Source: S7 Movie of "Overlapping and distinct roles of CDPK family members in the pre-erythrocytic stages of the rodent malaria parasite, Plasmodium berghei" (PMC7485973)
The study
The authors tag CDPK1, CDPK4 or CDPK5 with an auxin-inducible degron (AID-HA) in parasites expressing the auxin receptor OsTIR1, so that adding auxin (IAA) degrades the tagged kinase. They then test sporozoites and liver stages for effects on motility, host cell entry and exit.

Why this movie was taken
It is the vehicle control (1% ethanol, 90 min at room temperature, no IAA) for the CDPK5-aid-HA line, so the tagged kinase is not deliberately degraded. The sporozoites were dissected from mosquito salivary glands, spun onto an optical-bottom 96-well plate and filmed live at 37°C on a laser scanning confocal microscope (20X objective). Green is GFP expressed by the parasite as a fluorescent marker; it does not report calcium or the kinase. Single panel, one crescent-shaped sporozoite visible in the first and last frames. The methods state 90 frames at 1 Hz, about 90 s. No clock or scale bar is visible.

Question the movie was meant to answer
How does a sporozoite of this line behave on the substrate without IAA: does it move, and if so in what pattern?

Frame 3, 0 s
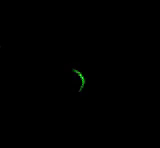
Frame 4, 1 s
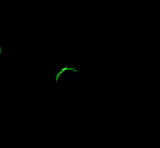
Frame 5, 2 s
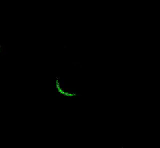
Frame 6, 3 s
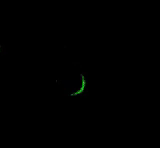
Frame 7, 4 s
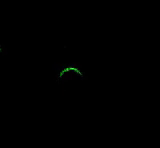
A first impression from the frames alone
The gliding circle migrates along one axis instead of wandering randomly. The notes treat the shifts as separate episodes. By eye from the extremes of each lap on the contact sheets, the larger ones (16-20 s, just after 52 s, about 72-80 s and the final laps) all point into the same displayed quadrant, up and somewhat right. The partial return near 61 s runs back along the same axis. Net displacement is about one body length, and I estimate it at roughly three-quarters of the path the centre travelled. The kymograph agrees: the lower crossing of the sampled line climbs from about 17 s to the end, although a widening circle alone would push it the other way. A faint speck beside the track stays within a few hundredths of a body length through about 84 s, in frames where the notes judged it too dim to use, so bulk plate movement is a weaker explanation. Independent adhesion slips should point in varied directions. A shared axis instead suggests something that repeats at the same phase of each lap, such as a stickier or smoother patch of well bottom, a slight slope, fluid flow, or a cell cycle of grip and curvature. It could also be chance in one cell with few shifts. The speck could be a stale compression block, which weakens it as a reference.

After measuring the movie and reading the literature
Circling malaria parasite slowly shifts sideways
One malaria sporozoite gliding in circles moved the centre of its loop about one body length, mostly in one direction, but the movement fits a slightly lucky random wander and gives no sign of a directing cue.

What cannot be tested comes first. This movie has no fixed landmark and no second circling cell, so a cue from the glass and slow movement of the field cannot be checked directly. The cause of the shift was not measured.

A sporozoite on glass glides in circles because its body is curved. In this vehicle-control movie the circle does not stay put. From circle fits in every frame, the centre moved 26 px, one body length (25.9 px), towards 63 degrees, and the net shift was 0.76-0.85 of its path. A separate ring search gives 24 px. The first reader's estimate by eye was good. The move came in two episodes, frames 1-27 and 54-91, separated by a near standstill.

No other circling cell in the movies opened did this: 0 of 4. Centres in S3 and S5 shifted 1.0-2.5 px, and two in S1 about 4-5 px by a rough fit. In S3 and S5 the centre hardly wanders at all. That counts against calling such wandering universal; it is 1 of 5 here.

Does the direction mean anything? A centre pushed along an axis should show squared displacement rising with the square of time. Here it rises almost in proportion to time, exponent 1.01-1.07. A matched random walk goes as far in about 4-8% of runs and as straight in about 1-7%, for windows of 4-15 frames; 19-frame windows are unremarkable. The track is also narrower than expected (p 0.02-0.035). These odds, from one cell picked because it drifted, leave room for weak persistence without establishing it.

A cycle repeating each lap is not supported: fitted radius does not depend on lap phase (p=0.41). Turning speed does (p=0.019), but also in the S5 parasite, which stayed in place.

The faint speck proposed as a reference holds an identical pixel value for 25 frames and fades in steps, so it is compression residue. Indirectly, background in three sister movies moved by under about 1 px (one reading 1.05).

The source paper counts gliding and attached/waving cells; the motility passages, Fig 5, S3 Fig and S4 Fig do not show circle drift. The nearest paper defines circular gliders as having displacement from their origin and describes more open 'meandering'.

My reading: a real shift in one cell, most likely undirected wandering; curvature or adhesion noise is only inferred. Many cells per well with a transmitted-light landmark would be needed to show more.

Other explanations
1. Stage or field drift (about 12%). For: no valid landmark in S7; only S7 shifts. Against: static background in S1, S3 and S5 (3 of 3) stays within about 0.7 px, apart from one 1.05 px reading in S3; motion is episodic with a stall. Indirect evidence only.
2. A direction set by substrate, slope, flow or a lap-locked cycle (about 12%). For: borderline straightness tests; step angle varies with phase, 5 deg, p=0.019; episodes at 45 and 56 deg. Against: S5 has as large a step modulation (7.4 deg, p=0.011) without migrating; no phase dependence of radius (p=0.41). Cannot be settled with one cell.
3. Compression or fitting artefact (about 3%). Against: two methods agree on 24-26 px, and the same methods give small shifts in S3 and S5.
4. Tag or vehicle effect (about 3%): one cell of this line, untestable.

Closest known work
Nearest: PMC12583564 (opened by passages): defines circular gliders as moving in circles 'with displacement from the point of origin', and 'meandering' as circular gliding in longer, more open arcs. Same kind of behaviour. Left as new: only a lap-by-lap measurement in one cell; no shared-axis test was found in the passages read.
PMC5438254 (opened by passages): tight concentric rings typical of wild type, irregular wider trails more frequent in the limp::gfp line; same non-concentric loops, in an altered line.
PMC11027264 (opened by passages): P. falciparum tracks with straightness index and angular dispersion; population measures.
PMC6498664 (opened by passages): SMOOT circling analysis, turn angle and displacement per frame.
PMC12884444 and PMC8033522 (opened by passages): 1-2 um/s on glass; persistence as circles per 100 s; force drops followed by speed peaks.
PMC5464670 (opened by passages): persistence classes and track plots.

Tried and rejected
Random-orientation tests of window shifts (p 0.008-0.032) and of lap steps (p=0.03): superseded by a random walk with noise and window averaging. Centroid lap fit: one lap straddling repeated frames gave an absurd centre. Speck and left edge as landmarks: compression residue. First automatic ring fit in S1 failed on the upper cell in two windows; the repeat is usable but rough, because the lower cell fits at the smallest allowed radius in most windows and is surrounded by debris. Time base: 24 apparent laps of radius about 13.7 px in 90 frames would mean nearly one body length per stated second, near 10 um/s for a 10-12 um cell (general knowledge), against 1-2 um/s on glass. The stated 1 s interval may not apply; conclusions are per frame. S3 and S5 step by similar angles.

